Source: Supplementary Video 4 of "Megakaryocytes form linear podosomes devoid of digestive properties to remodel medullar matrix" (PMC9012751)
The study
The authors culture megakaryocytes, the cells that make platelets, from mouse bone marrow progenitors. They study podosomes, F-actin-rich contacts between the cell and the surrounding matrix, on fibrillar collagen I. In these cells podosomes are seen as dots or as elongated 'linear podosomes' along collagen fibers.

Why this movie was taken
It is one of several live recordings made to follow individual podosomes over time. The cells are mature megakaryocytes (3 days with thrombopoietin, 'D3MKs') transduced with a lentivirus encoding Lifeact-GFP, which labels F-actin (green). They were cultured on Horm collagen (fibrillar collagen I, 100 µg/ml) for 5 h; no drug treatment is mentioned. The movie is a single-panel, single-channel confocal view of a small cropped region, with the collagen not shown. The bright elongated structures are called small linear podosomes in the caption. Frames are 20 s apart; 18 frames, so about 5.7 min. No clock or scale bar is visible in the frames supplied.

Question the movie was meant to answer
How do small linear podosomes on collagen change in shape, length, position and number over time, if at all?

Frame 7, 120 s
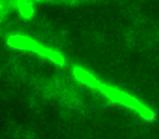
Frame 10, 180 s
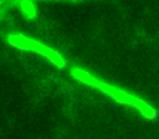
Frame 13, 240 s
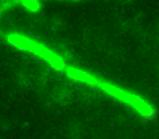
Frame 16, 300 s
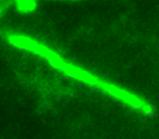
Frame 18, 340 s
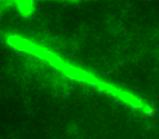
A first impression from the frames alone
A constriction fills and returns at nearly the same place without completing a split. Seen: a waist is present at 100-180 s, fills by about 220 s, returns sharply at 240 s, is deepest at 280 s and partly refills by 340 s, always close to the same point along the track. Random turnover would be expected to thin the rod at varying sites, so the site seems to be remembered. Inference: it may mark a boundary between core units, a fibre crossing or kink, or a place with fewer adhesion receptors.

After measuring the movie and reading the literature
Actin rods on collagen weaken at recurring points
In a platelet-making cell, an actin rod gripping collagen thinned, filled for about 40 seconds and thinned again within about 0.2 micrometres of the same point (one event), and in one sister movie two gaps reopened near their earlier positions in 9 of 10 cases.

Megakaryocytes grip collagen with rods of F-actin called linear podosomes. The source paper shows this movie as two short rods fusing. The first reader noticed a waist in the middle of the longer rod that fills and returns.

It cannot be said why. Collagen is not shown and only F-actin was imaged, so the test that would separate a joint between actin units from a feature of the fibre cannot be run here.

The waist itself is real, as one event. It lies at 106-111 px along the track in frames 6-10, is filled by frame 12, returns at frame 13, is deepest at frame 15 and partly refills by frame 18, at 103-110 px. The two episodes differ by 2 px, about 0.15 um by a rough scale. Some facts temper this. A weak narrowing exists from frame 2. In the two filled frames the thinnest point is 12 px away. One return so close has a chance near 0.06. The rods are saturated, so width stands in for actin. Drift, bleaching and duplicate frames do not explain the waist.

Three sister movies were tested, one rod or track each. In Video 3, gaps at two sites reopened within 3 px of an earlier gap in 9 of 10 cases against 37% expected, and this held in 11 of 12 detection settings. In Video 5 it was 5 of 8 against 19%, significant in 6 of 12 settings. In Video 6, gaps keep fixed positions for long periods, but return after closure is weak: 27 of 31 against 70% with short closures, 11 of 14 (p=0.17) and 4 of 7 (p=0.46) with longer ones. So return to the same place is well supported in one rod, partly in a second, and not established in the third.

I favour joints between units as weak points, at about 45%. The evidence is divided: Video 3 gaps drift with the rod tip, while in the main movie the waist stays put as the tip grows, which a fixed fibre feature (about 30%) would also give. Saturation may hide joints that never closed.

The nearest paper I opened is the source itself. It reports fusion, fission and dot spacing, and its Fig. 3a prints a gap closing and reopening without remark. What remains new is the count of returns in Video 3. Nine searches found no report of recurring sites, though one key oscillation paper could not be read.

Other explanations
1. Fixed collagen feature (crossing, bend, thin or receptor-poor stretch), about 30%. For: the waist stays put while the tip grows; Video 6 sites barely move; Video 5 has a permanent gap inside a bend. Against: Video 3 sites drift with the tip, unless the fibre is pulled; no clear kink at the main waist (a few degrees). Not excluded.
2. The joint never closes and clipping hides it: about 30% as a contributor, compatible with 1 or the joint reading. For: Video 3 sites are fully clipped in 51-68% of frames. Against: the width dip also vanishes in f12. It would turn 'refills' into 'persists'.
3. Chance turnover in the main movie, about 20%: n=1, p about 0.06, and the minimum spent two frames at s=95. Video 3 argues against it as a general account.
4. Drift, focus, bleaching, duplicate frames: under 5%.
5. A second filament sweeping past: spikes at s=130 (f11) and 111 (f12) before re-thinning at 105; two frames, under 5%.

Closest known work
Nearest opened: PMC9012751 (source). Same: fusion, fission and dot spacing on collagen, and a printed reopening. New here: the count showing that reopenings fall near earlier gaps in Video 3.
PMC12364889 (2025 review, same group; opened by keyword): alignment and fusion of dots; no recurring split sites in the passages found.
PMC4745666 (opened): linear invadosomes along collagen I fibrils; no gap dynamics.
PMC5765046 (abstract only): rosettes divide by fission; different structure.
PMC5062568, PMC10202956, PMC5802837 (abstracts only): oscillating, myosin-coupled podosome clusters, not collagen rods.
PMC3562466: not in the open collection, not read. Nine searches found no paper on recurring gap sites (the first version wrongly said ten).

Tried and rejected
Results against the reading:
- Video 6 recurrence fails with longer closure: 11/14 (p=0.17), 4/7 (p=0.46); only 3 of 12 settings significant.
- Video 5 fails at prominence 45: 2/6, p=0.17. Video 3 fails in 1 of 12 settings (4/6, p=0.07).
- Main movie: single return, p about 0.06; minimum at s=94-95 in f11-12.
- First-half versus second-half gap map: Video 3 r=0.41, 10% of shifts as good; Video 6 r=0.65, 2%.
- The waist does not follow the rod tip whereas Video 3 gaps do: the two movies disagree on what the site is tied to.
Rejected explanations: drift, bleaching, duplicates; side spike as cause of filling. A kink at the waist is inconclusive.
Not run: collagen test in Video 8, whose fibres move. Video 2 is a rotating still.

